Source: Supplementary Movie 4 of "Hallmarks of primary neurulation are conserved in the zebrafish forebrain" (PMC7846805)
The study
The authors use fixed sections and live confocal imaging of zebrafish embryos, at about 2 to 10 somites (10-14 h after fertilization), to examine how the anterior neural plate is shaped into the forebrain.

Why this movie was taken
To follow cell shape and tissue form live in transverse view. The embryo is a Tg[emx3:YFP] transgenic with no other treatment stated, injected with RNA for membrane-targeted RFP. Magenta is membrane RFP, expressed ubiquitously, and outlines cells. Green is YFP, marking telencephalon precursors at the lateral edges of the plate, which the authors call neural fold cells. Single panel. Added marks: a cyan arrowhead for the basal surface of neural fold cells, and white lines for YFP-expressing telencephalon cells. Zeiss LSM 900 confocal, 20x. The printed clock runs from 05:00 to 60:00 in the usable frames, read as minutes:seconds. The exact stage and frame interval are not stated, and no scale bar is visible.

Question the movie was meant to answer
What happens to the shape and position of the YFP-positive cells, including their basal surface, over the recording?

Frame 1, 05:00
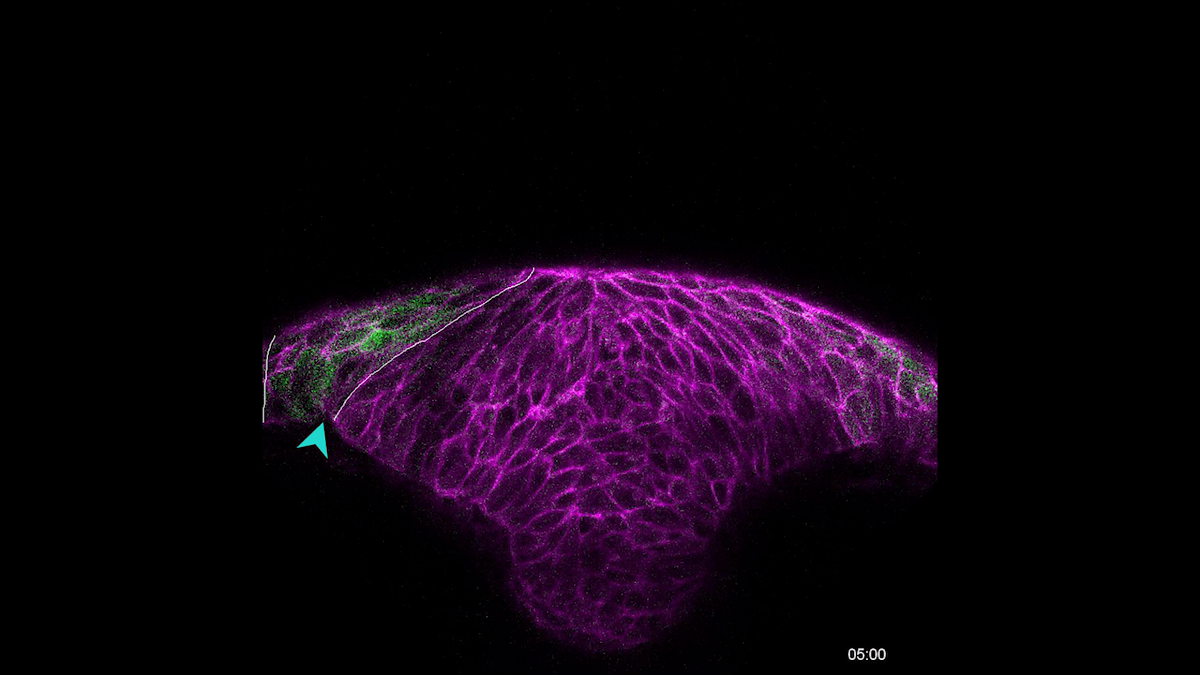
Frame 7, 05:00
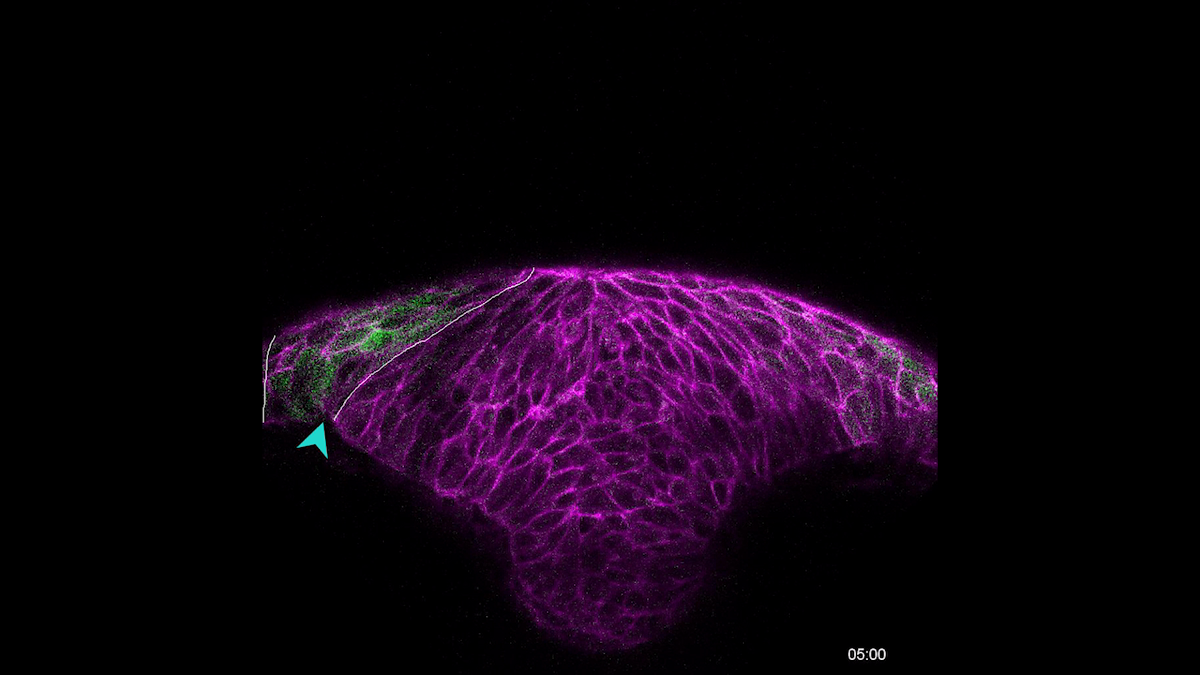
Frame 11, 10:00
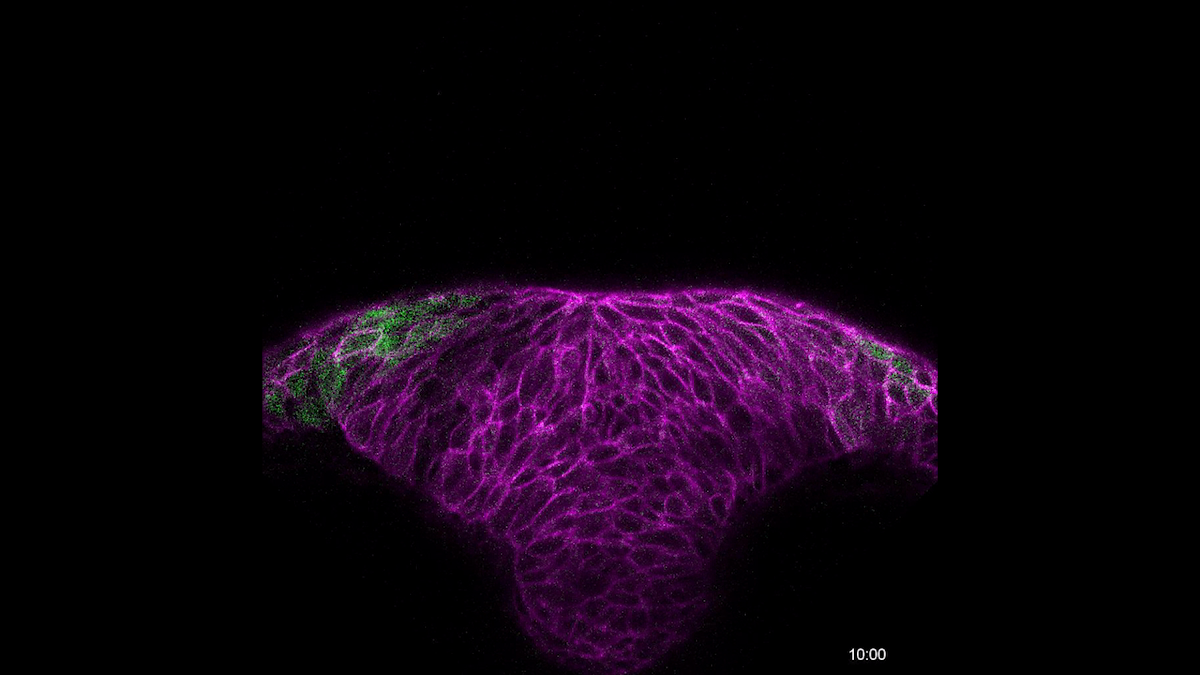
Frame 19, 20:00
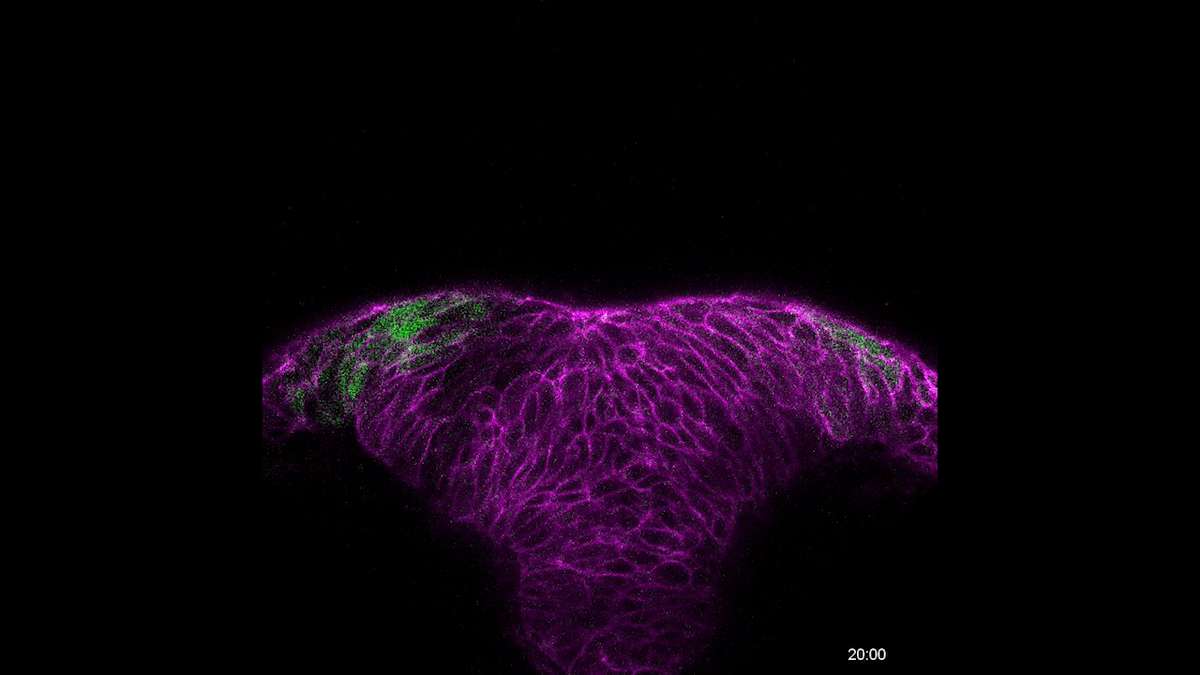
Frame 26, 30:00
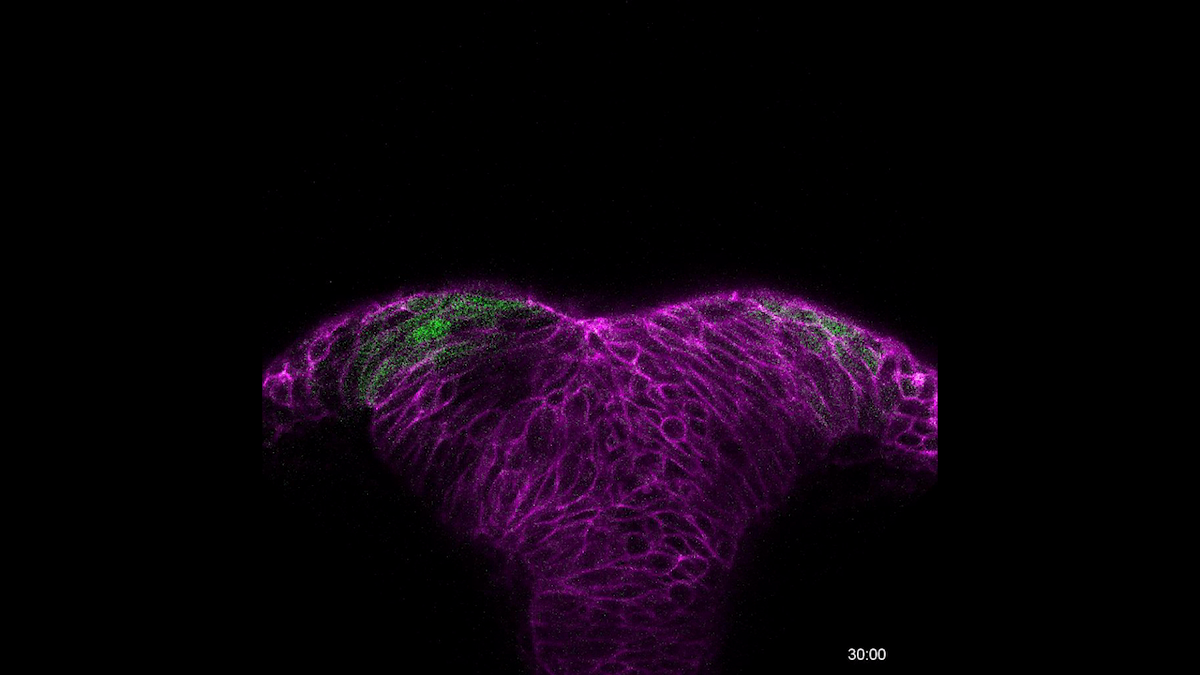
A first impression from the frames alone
Opposite fold converges without the long labelled arcs seen on the marked side. Seen: labelled cells here include wide-based profiles at the deep edge early on. By 40:00 to 60:00 most YFP lies in short, rounded or oval profiles just beneath the surface, little remains at the notch, and yet the leading cells almost reach the groove. The long curved membranes deep to them are largely unlabelled. Inference: the two sides may be in different phases or at different axial levels, or labelled cells may be able to converge without in-plane elongation anchored at the base. This is a possible counterexample to a single sequence of basal taper, elongation and convergence.

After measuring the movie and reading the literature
Paler brain fold's short cells are likely sectioning
In one movie of the forming fish forebrain, the glowing cells of the paler fold briefly look round and shallow while moving to the middle, but they look spindle-shaped minutes later and faint glow reaches the deep edge, so the movie does not show a different way of moving.

Two tests would decide this finding and neither can be run: the tilt of the optical plane, and whether each cell on the paler fold keeps its base. Both need the z-stack. The cause below is therefore inferred, from one embryo.

Telencephalon precursors marked by emx3:YFP move from the plate edges to the midline. The paper shows elongated cells with bases gathered at one focus (Fig. 3) and illustrates this movie with the brighter fold alone (Fig. 5d-f). The first reader saw short labelled profiles converging on the other fold, with unlabelled arcs beneath.

Several parts of that fail. Round profiles are common at 40 min (9 of 17 below aspect ratio 1.7; marked side 4 of 18) but almost absent at 45-60 min (1 of 32; marked side 12 of 54). The deep arcs are dim, not unlabelled: YFP near the notch stays above midline tissue through 50 min and reaches background only at 55-60 min. My own first result, that the label retreats from the deep edge, was mostly set by threshold; the threshold-free deep fraction does not fall overall.

What survives is narrower. From 15 to 50 min the paler fold's label is shallower than the marked fold's (deep fraction 0.31 against 0.53 at 40 min), and dimming the marked fold does not reproduce this. The paler fold's label also moves medially at least as far.

The folds are not equivalent sections. The paler fold is thicker at its notch, and at 60 min matches the other at 30 min. In Supplementary Movie 3 the notches are again unequal, by eye, with the other image side ahead, and both folds later show long arcs to the notch. The authors told reviewers that fold cells approach the midline obliquely. Different phase or section plane is my preferred reading, about 70%.

The main rival is biological: superficial cells without a base riding over an anchored layer. Superficial tissue moved faster than deep in 9 of 10 intervals here, but also in 7 of 10 on the marked side, and cells pivoting about a fixed base would do the same. No single cell is shown to lack a base. In the hindbrain, superficial cells do stay superficial while converging (PMC4022452).

The paper does not compare sides in any figure I opened, including Figs 8 and 9; its Fig. 4 already shows mixed cell shapes. The movie is not a counterexample to basal taper, elongation and convergence. Sparse label with z-stacks would settle it. Interest is low.

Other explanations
1. Superficial emx3+ cells without basal attachment ride over a deep anchored layer, about 20%. For: superficial faster than deep in 9/10 right intervals; right label genuinely shallower; the plate is multilayered. Against: cells pivoting about a fixed base give the same gradient; left shows it in 7/10; 0 right cells had a base that could be followed, so 0 are shown detached.
2. Weak label in basal parts makes deep cells look unlabelled, about 10% as the whole cause. For: faint deep YFP present, apparent retreat depends on threshold. Against: dimmed left stays deep.
3. A fixed left-right difference in mechanism, under 5%. Against: one embryo; in Supp. 3 the other image side leads; Fig. 2f folds look alike. Embryo left/right is not stated.

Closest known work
Nearest: PMC7846805 (source, opened): same movie, marked fold reported as basal narrowing with convergence; opposite fold not analysed. 
PMC3898423 (Ivanovitch 2013, opened in passages): same emx3:YFP line and tissue; core eye-field cells off the basal lamina; telencephalon polarises late (about 12 somites). No side comparison or tracked fold-cell bases in the passages read. 
PMC4022452 (Araya 2014, opened in passages): hindbrain plate; superficial nuclei stay superficial and deep stay deep while converging. Closest to rival 1, different axial level. 
PMC12509490 (opened in passages): contractile, protrusive superficial hindbrain plate cells during convergence. 
Left as new: only an unexplained one-embryo side difference in depth of label.

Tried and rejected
Green-excess measure failed on the right, where YFP overlaps brighter mRFP. Noise-scaled threshold rose from about 14 to 30 and exaggerated the loss of deep label; withdrawn as evidence of retreat after a check. Fixed midline x=590 misassigned the left tip at 55-60 min, so right lead values and the 60-min centroid are not used. Left notch at 55-60 and right notch x at 5-10 min jumped and are discarded. Deep fraction at 60 min is numerically unstable. Phase and tilt cannot be separated from one plane. 'Artefact' is the best-fitting category, inferred and not proved.

